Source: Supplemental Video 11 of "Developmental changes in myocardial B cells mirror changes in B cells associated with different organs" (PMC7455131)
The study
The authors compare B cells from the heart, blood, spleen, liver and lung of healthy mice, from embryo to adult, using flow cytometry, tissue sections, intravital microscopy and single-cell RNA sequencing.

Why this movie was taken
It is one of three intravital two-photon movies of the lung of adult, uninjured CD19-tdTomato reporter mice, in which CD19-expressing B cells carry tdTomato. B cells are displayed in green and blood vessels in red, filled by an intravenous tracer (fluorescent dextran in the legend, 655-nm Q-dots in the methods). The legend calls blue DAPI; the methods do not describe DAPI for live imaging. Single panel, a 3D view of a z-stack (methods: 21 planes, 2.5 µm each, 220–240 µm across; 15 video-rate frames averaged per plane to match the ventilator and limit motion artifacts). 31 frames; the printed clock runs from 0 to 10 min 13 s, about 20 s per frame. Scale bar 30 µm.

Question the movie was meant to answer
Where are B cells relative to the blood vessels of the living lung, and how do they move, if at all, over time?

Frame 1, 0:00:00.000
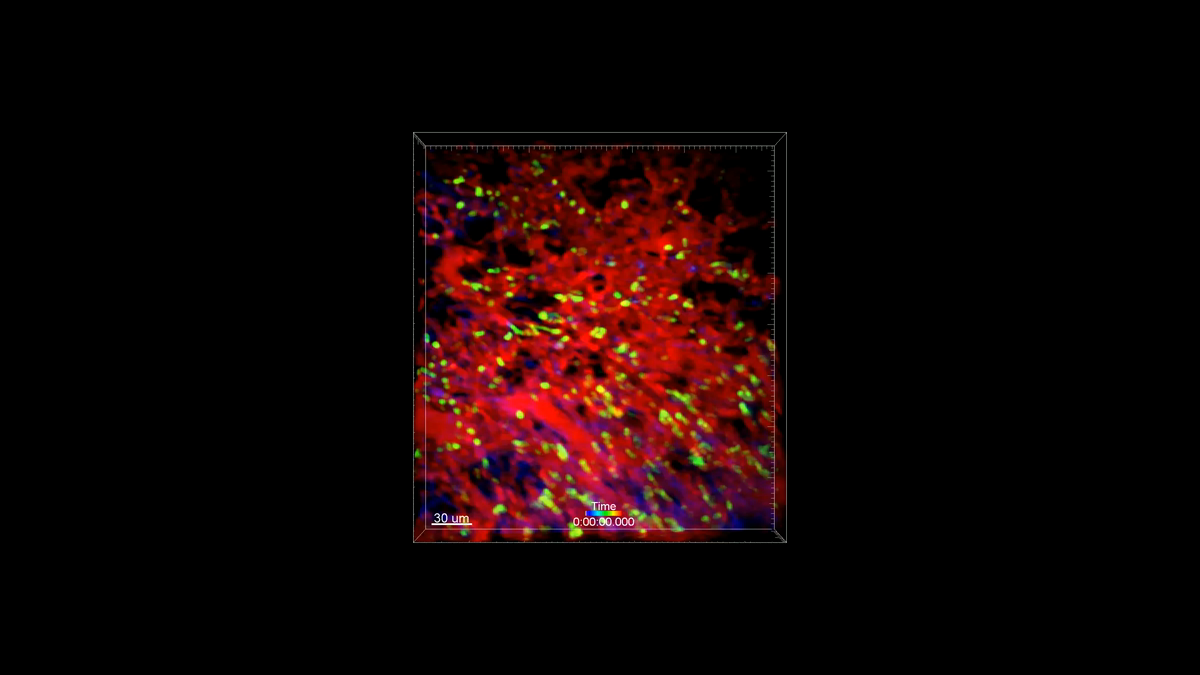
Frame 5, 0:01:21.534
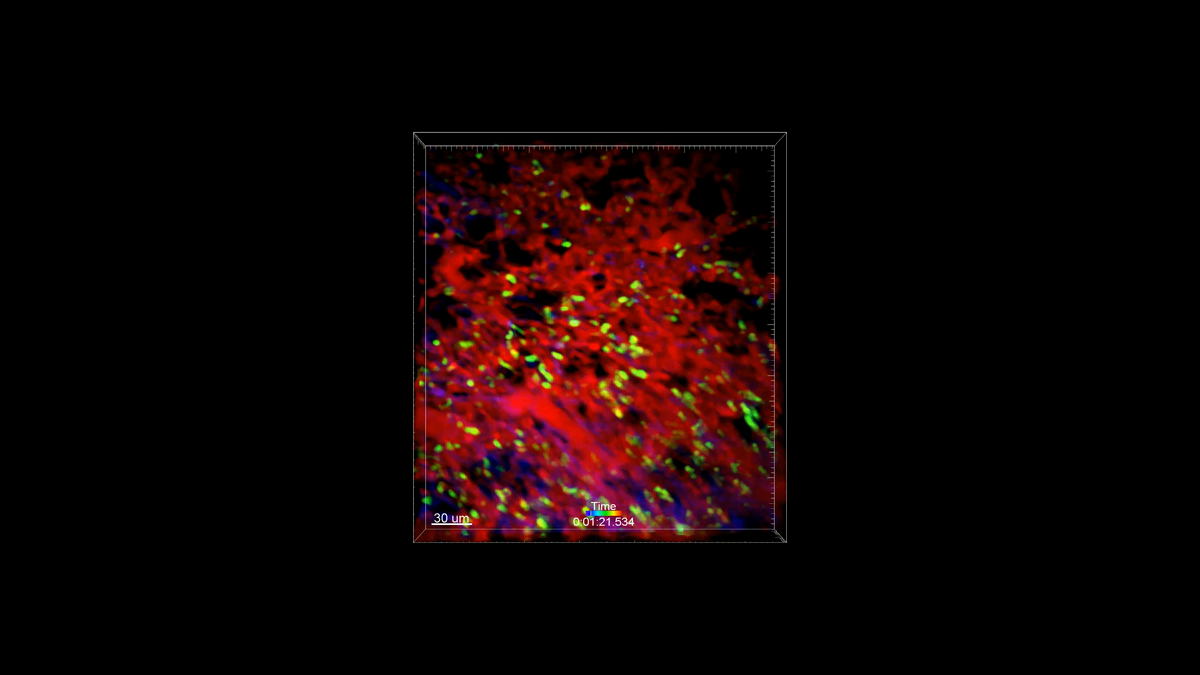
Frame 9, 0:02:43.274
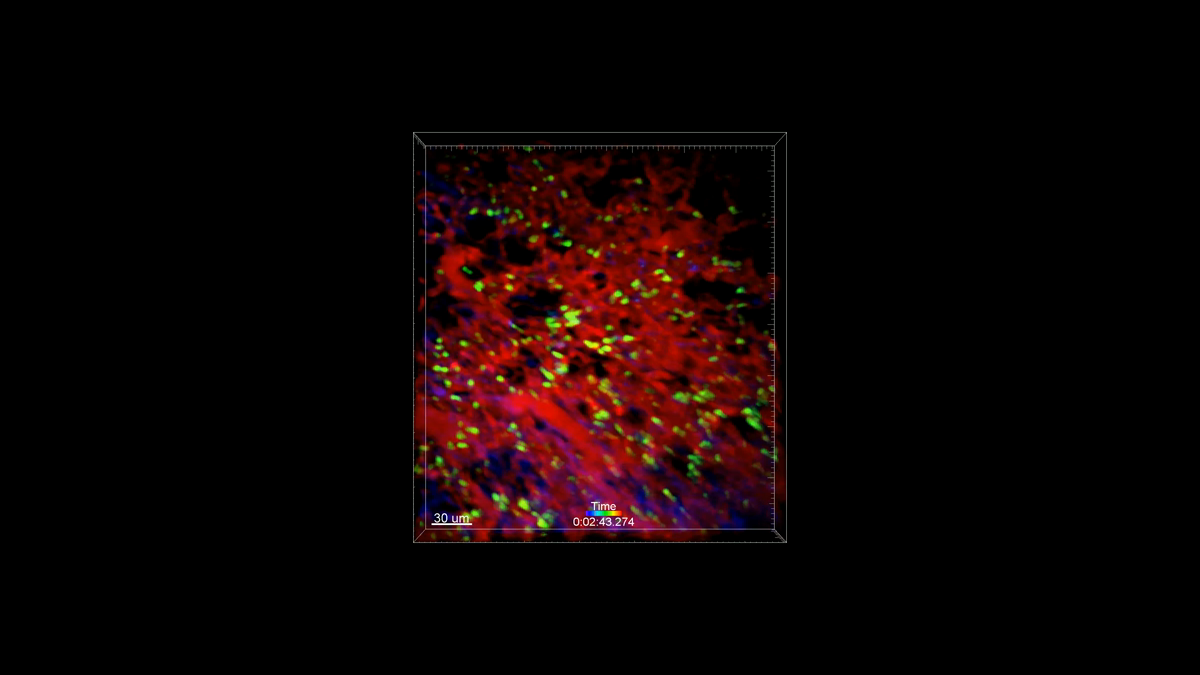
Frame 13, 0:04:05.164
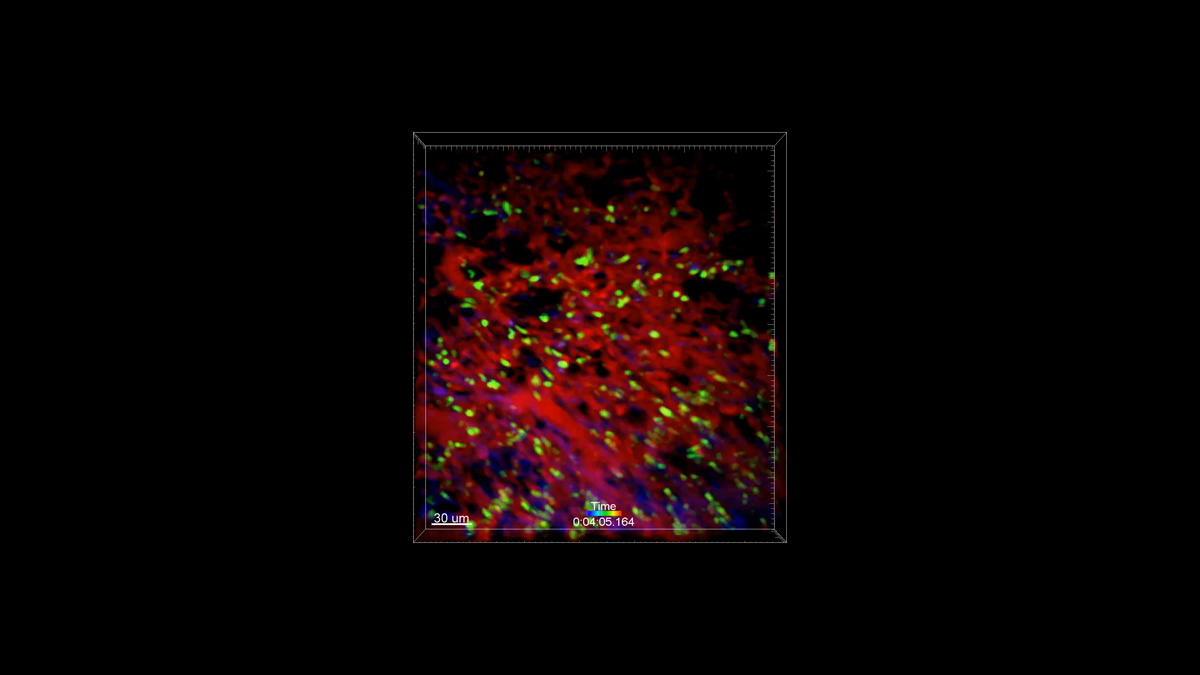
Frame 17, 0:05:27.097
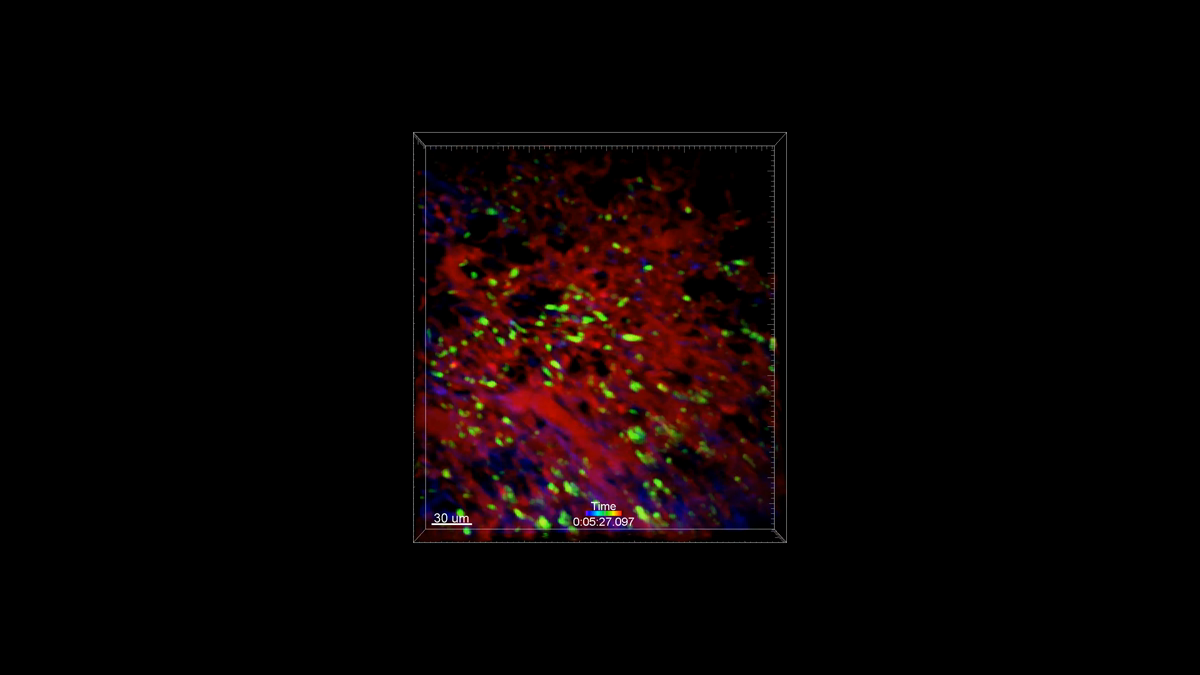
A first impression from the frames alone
B cells repeatedly stop at a fixed spot of the third signal. Frames: a small third-signal spot stays at the air-space margin throughout. The streak-shaped B cell has one end at or on this spot through most of 0:00-5:27. The spot remains visible when the streak is absent (5:47-6:49). B cells touch or overlap it again around 8:10, 8:51-9:32 and 10:13. Inference: the stop may be tied to a structure and not only to a narrow lumen, for example an endothelial or perivascular nucleus bulging into the capillary, a junction collagen fibre, or an autofluorescent macrophage that B cells contact. The notes describe refilling of this site but not the spot. Projection overlap and the unknown identity of the third signal limit confidence.

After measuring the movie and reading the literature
B cells pause beside a fixed blue spot
In one living mouse lung, B cells repeatedly occupied a short capillary stretch ending at a fixed blue spot, but mostly several micrometres from the spot itself, and paused cells elsewhere showed no clear tendency to sit at such spots.

The test that would decide this, depth of cell against depth of spot, cannot be run on a projected movie. What follows is 2D.

The source paper reports that some B cells pause in lung microvessels. The first reader proposed that one pause is tied to a small structure seen in the blue third signal.

The spot is real. It is present in 31 of 31 frames, moves only with the drifting tissue, and persists without a B cell, so label spill-over did not create it. Green lies on it in 19 of 31 frames, and in 14 of the first 17 a green object reaches within 1.4 px. It is free in frames 18-21.

Where the cells park argues against the spot as the stopping point. Green is in the adjoining segment in 25 of 31 frames, and occupancy along it peaks 7-10 um from the spot (about 0.8 against 0.58). In frames 22-24 and 26 a cell sits there without touching the spot, and contacts in frames 27-29 come from other paths. About a quarter of nearby mesh points are at least as busy.

Across this movie, 70 of 213 stops lie within 8 px of a blue spot against 63.9 expected (p=0.18), and 33 against 33.5 for brighter spots. By edge contact, 30 of 151 spots are touched by lasting green against 24.2 expected (p=0.12). Planting the effect in 5% of spots or 10% of stops was detected. Video 12 agrees; Video 13 is too short to say much. Some results lean the other way: median distances are slightly shorter than expected (uncorrected p=0.048 and 0.005), 8 of the 15 longest stops are near a spot against 3.8 expected (p=0.019), and all six edge tests lean positive without reaching significance. A strong rule is unsupported; a weak one is not excluded.

The likeliest account is ordinary: leukocyte retention in lung capillaries that force cells to deform, as described generally and for neutrophils. Here this cause is inferred. The streak is about 3 um wide and the empty segment is dim in tracer, as a narrow lumen would give, but overlap with a dark gap would do the same, and stops elsewhere lie in brighter tracer than average.

Figure 6C shows stills of these movies without stop sites. The legend calls blue DAPI; the methods read describe DAPI only for sections, so its identity is open. Macrophage-made adhesion hot spots exist for neutrophils in inflamed gut, but nothing here shows one for lung B cells. What remains new is one described site.

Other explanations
The first two and a small remainder share the 35% left; the others may hold together with any of them.
1. The blue structure causes or helps the stop at this site (bulging nucleus, macrophage, fibre): about 15%. For: contact in 14 of the first 17 frames; longest green run at the spot is 12 frames. Against: the run in the segment is 17 frames, occupancy peaks away from the spot, 4 later frames lack contact, and no significant population effect.
2. Weak general tendency to stop at blue spots: about 10%. For: small median shifts, 8 of 15 longest stops, all edge tests leaning positive. Against: 70 of 213 against 63.9 expected, 33 against 33.5 for brighter spots, no significant repeat in Video 12.
3. Contact is only projection overlap at different depths: about 40%, compatible with the best explanation. Cannot be tested in this render.
4. Frames 1-17 are largely one immobile cell, so independent stops are few: about 60%, compatible. 20-s sampling cannot prove identity.
5. Bleed of tdTomato into blue makes the spot: under 2%. For: general bleed of about 16 levels where green exceeds 150, rises in 2 of 6 contact frames. Against: spot present in green-free frames.

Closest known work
Nearest opened: PMC7455131 (passages), the source paper: the same B cells pausing in lung microvessels. Left as new: only the description of one repeatedly used segment beside a blue spot, n=1 site in one movie.
PMC7145899 (opened, passages): review; alveolar capillaries are the main site of leukocyte retention, with passage through narrow segments needing deformation, described mainly for neutrophils.
PMC12126238 (opened, passages): neutrophils deform and transit slowly in lung capillaries under 5 um; different cell.
PMC10378177 (opened, passages): vessel-associated macrophages make ICAM-1 hot spots for neutrophils in inflamed gut; the kind of landmark effect proposed, but other cell, organ and state.
PMC9715433 (abstract only): T and B cell transmigration hot spots in lymph-node venules.
PMC13419584 (abstract only): neutrophil confinement in lung capillaries.
PMC11837973: opened, no match to the terms on second harmonic or autofluorescence.

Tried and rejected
Enrichment of stop centres near spots, three run lengths by three contrast thresholds: 1 of 9 counts at p<0.05 (12-frame stops, all spots, 8 of 15), and 3 of 9 medians (p 0.005, 0.018, 0.048), all uncorrected; high thresholds often lean the other way. Stops against single-frame cells: the 22 brightest spots gave p=0.032 (median 33.3 against 36.0 px), too far to mean contact, others not significant. Edge contact: 0 of 6 significant, all leaning positive. Pixel correlation of green occupancy with blue contrast: rho -0.011, inside the shifted-map null. Around the 19 brightest inner spots occupancy is raised (0.096 against 0.059 at 18-25 px), still 0.087 at 9 px: partly against my reading, more likely a broad gradient. Video 13: single-frame detections lie nearer blue than stops, probably noise in a blue-rich region. A second candidate, a cell at the pink spot near (558,346) from frame 22, is one example. Caveats: 2D only; the 3.5-px linking means a stop can be a position refilled by different cells; automatic scale-bar reading failed.

